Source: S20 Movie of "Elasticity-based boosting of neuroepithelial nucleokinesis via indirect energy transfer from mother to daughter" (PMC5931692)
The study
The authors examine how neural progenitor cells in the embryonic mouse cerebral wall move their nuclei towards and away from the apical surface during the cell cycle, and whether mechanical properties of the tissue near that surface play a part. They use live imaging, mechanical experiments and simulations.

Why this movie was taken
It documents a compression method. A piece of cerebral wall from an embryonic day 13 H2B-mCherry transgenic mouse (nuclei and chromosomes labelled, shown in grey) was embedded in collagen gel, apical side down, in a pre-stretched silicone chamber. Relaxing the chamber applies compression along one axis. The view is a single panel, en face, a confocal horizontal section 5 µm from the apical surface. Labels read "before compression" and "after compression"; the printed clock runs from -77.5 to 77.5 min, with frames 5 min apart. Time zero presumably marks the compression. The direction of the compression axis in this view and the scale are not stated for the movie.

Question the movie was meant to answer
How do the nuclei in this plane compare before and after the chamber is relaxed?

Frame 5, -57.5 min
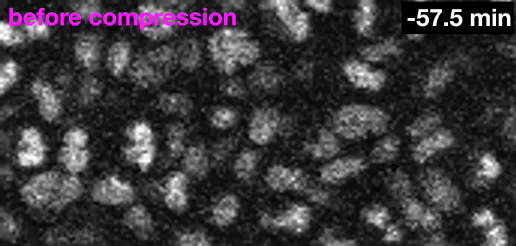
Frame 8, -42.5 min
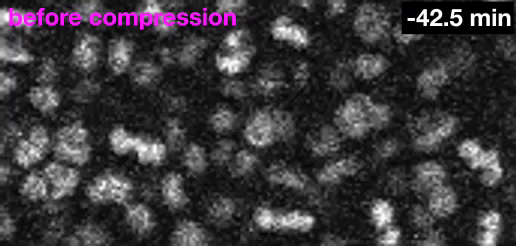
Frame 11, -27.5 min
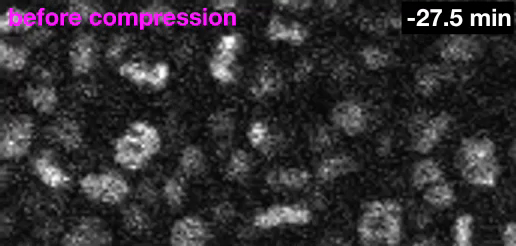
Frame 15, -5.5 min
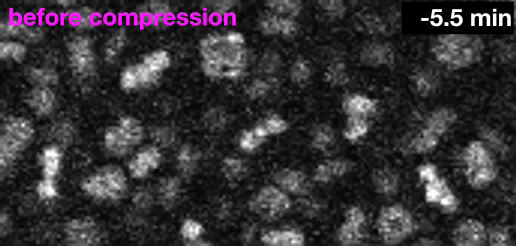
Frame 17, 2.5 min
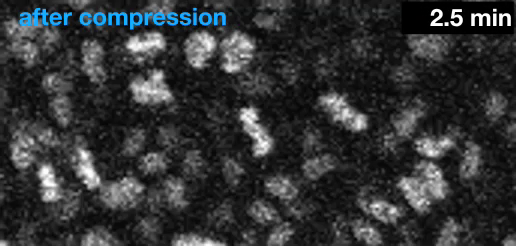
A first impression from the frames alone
A G2-like nucleus seems to wait about two hours in the apical plane before mitosis. Seen: a large oval granular nucleus can be followed at nearly the same place from about -62.5 min until its chromatin clumps at 62.5 min and forms a prometaphase-like figure by 77.5 min. It shifts a little with compression and its profile looks larger after loading. Neighbours divide and their daughters fade while it stays. Known: progenitor nuclei generally descend in G2 and divide apically, so arrival is usually thought of as close to mitosis. Inference: this nucleus probably arrived early and spent much of G2 parked 5 µm from the surface, so apical arrival alone may not trigger mitosis, and parked nuclei would add to apical crowding. A large nucleus at the upper right, partly hidden by the clock, also persists for over an hour. Replacement by another nucleus between frames is possible but the continuity argues against it.

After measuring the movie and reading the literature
One nucleus seems to linger before dividing
In a single-plane movie of embryonic mouse brain, one nucleus (or possibly two in turn) occupies the same spot near the inner surface for about two hours before its chromosomes condense, while some others appear only minutes before condensing.

Whether one nucleus or two held this site cannot be tested: the movie is one plane, every nucleus is labelled and nothing marks cell-cycle phase. Everything below is limited by that, and by n=1.

Cortical progenitor nuclei descend in G2 and divide at the apical surface (established). The first reader saw one that seemed to wait. The occupancy is real. A granular profile holds one lower-left site from about -65 min until chromatin condenses near 60 min and becomes bar-like by 77.5 min. That is 120-125 min; earlier frames are ambiguous. At compression it moves 12.8 px across and 6.9 px down, close to the 12.8 and 7.5 px fitted for the tissue, though that fit is rough.

One detail is corrected. The profile does not enlarge at loading. It is flat until 7.5 min, then grows about 1.6-fold by 22.5 min. This step is the main evidence against a single nucleus, because a second one may have moved in. There is also a brief dip in brightness, but no gap, double outline or sideways jump. Neighbours changed by a median of 1.03-1.25-fold, yet their upper quartile reached 1.71-fold, so the growth is not exceptional. Source Fig 4D shows premitotic soma growth, but running on into M phase, whereas here it ends about 35-40 min earlier. I put one nucleus at about 60% and a relay at about 30%.

Of ten other mitoses traced by eye, four were absent or only a faint spot 5-10 min before condensing. Four had a granular nucleus at the site for about 25 min or more, and two were unclassified. None showed two hours. Two edge-cut nuclei stayed about 45 and 80 min.

The interpretation is partly supported. Early arrival is likely. G2 throughout is inferred, and late S is not excluded. That arrival does not trigger mitosis, or that waiting nuclei add to crowding, is untested. Compression cannot explain the first 65-70 min but could have affected the rest.

No other opened movie shows two hours (0 of 4). S14 and Fig 4C-D do show subapical G2 somata for 60-85 min before M phase without compression, so an hour is ordinary. I found no arrival-to-mitosis time in the paper passages read. A later mouse study reports slow, variable G2 descents with pauses before arrival; zebrafish retina shows descent about 30 min before metaphase. What is left as new is one longer stay, of unproven identity. A z-stack with a PCNA reporter would decide.

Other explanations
1. Relay of two nuclei (about 30%): a lingering daughter or other cell at frames 3-18, then a G2 nucleus entering at frames 18-20. For: the 1.6x step, changed outline and brightness dip; late sister daughters stay 82 ± 39 min and some about 3 h in controls (Fig 6H); apparent replacement at one site cannot be excluded in mitoses C, D and H either. Against: no gap, double outline or lateral jump at frames 17-20.
2. One nucleus clipped by the plane until about frame 18, then moving into it (about 10% as the main account, and may contribute to the best explanation). For: many neighbours also grew in section after compression, upper quartile up to 1.71x. It would mean residence close to the plane rather than at final depth. Against a whole-tissue focus shift as the full cause: the neighbour median is only 1.03-1.25x.
3. Compression lengthened the wait: cannot explain the first 65-70 min, but the last hour was under compression and there is no unloaded counterpart of this length.
4. Duplicate or spliced frames: unlikely, since neighbours move and divide between successive frames.

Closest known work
Nearest: source PMC5931692 (opened), Fig 4C-D and S14. Same: soma already subapical in G2 for 60-85 min before M. Left as possibly new: a stay of about 120 min in one plane, n=1, with identity unproven.
PMC11659106 (opened): mouse telencephalon; at E13 apical migration takes 180.9 ± 90.9 min with about one 21.5 min pause at about 28 µm. Same: slow, variable G2 nuclei. Differs: pauses are before arrival; the parts read give no arrival-to-mitosis time.
PMC2791877 (opened by passages): zebrafish retina, directed descent starts about 30 min before the metaphase plate; differs in tissue and timing.
PMC7615048 (opened by passages): fly wing disc model assumes an apical zone only mitotic nuclei enter; this nucleus would not fit that assumption, in a different tissue.
PMC4309187 (opened by passages): review; mouse G2 nuclei move persistently until they reach the surface.
From memory, not opened: Spear and Erickson 2012 (chick two-step apical movement), Okamoto 2013. Either could already report apical waiting.

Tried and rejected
Regional registration across compression gave correlations of only about 0.46; replaced by block matching with a robust fit, itself rough. The automatic neighbour-area control cut the subject at frames 21-22 and showed wide neighbour scatter, so it does not show the subject's growth to be unusual. An automatic dwell-time distribution was not attempted: crowding in a single plane makes identity unsafe. The lower-left neighbour from frame 22 was granular at frame 32 and unclear at 30-31, so it was not used. First script failed on an import. The idea that the late growth is a fixed signature of commitment was dropped: one case, and the timing differs from Fig 4D.

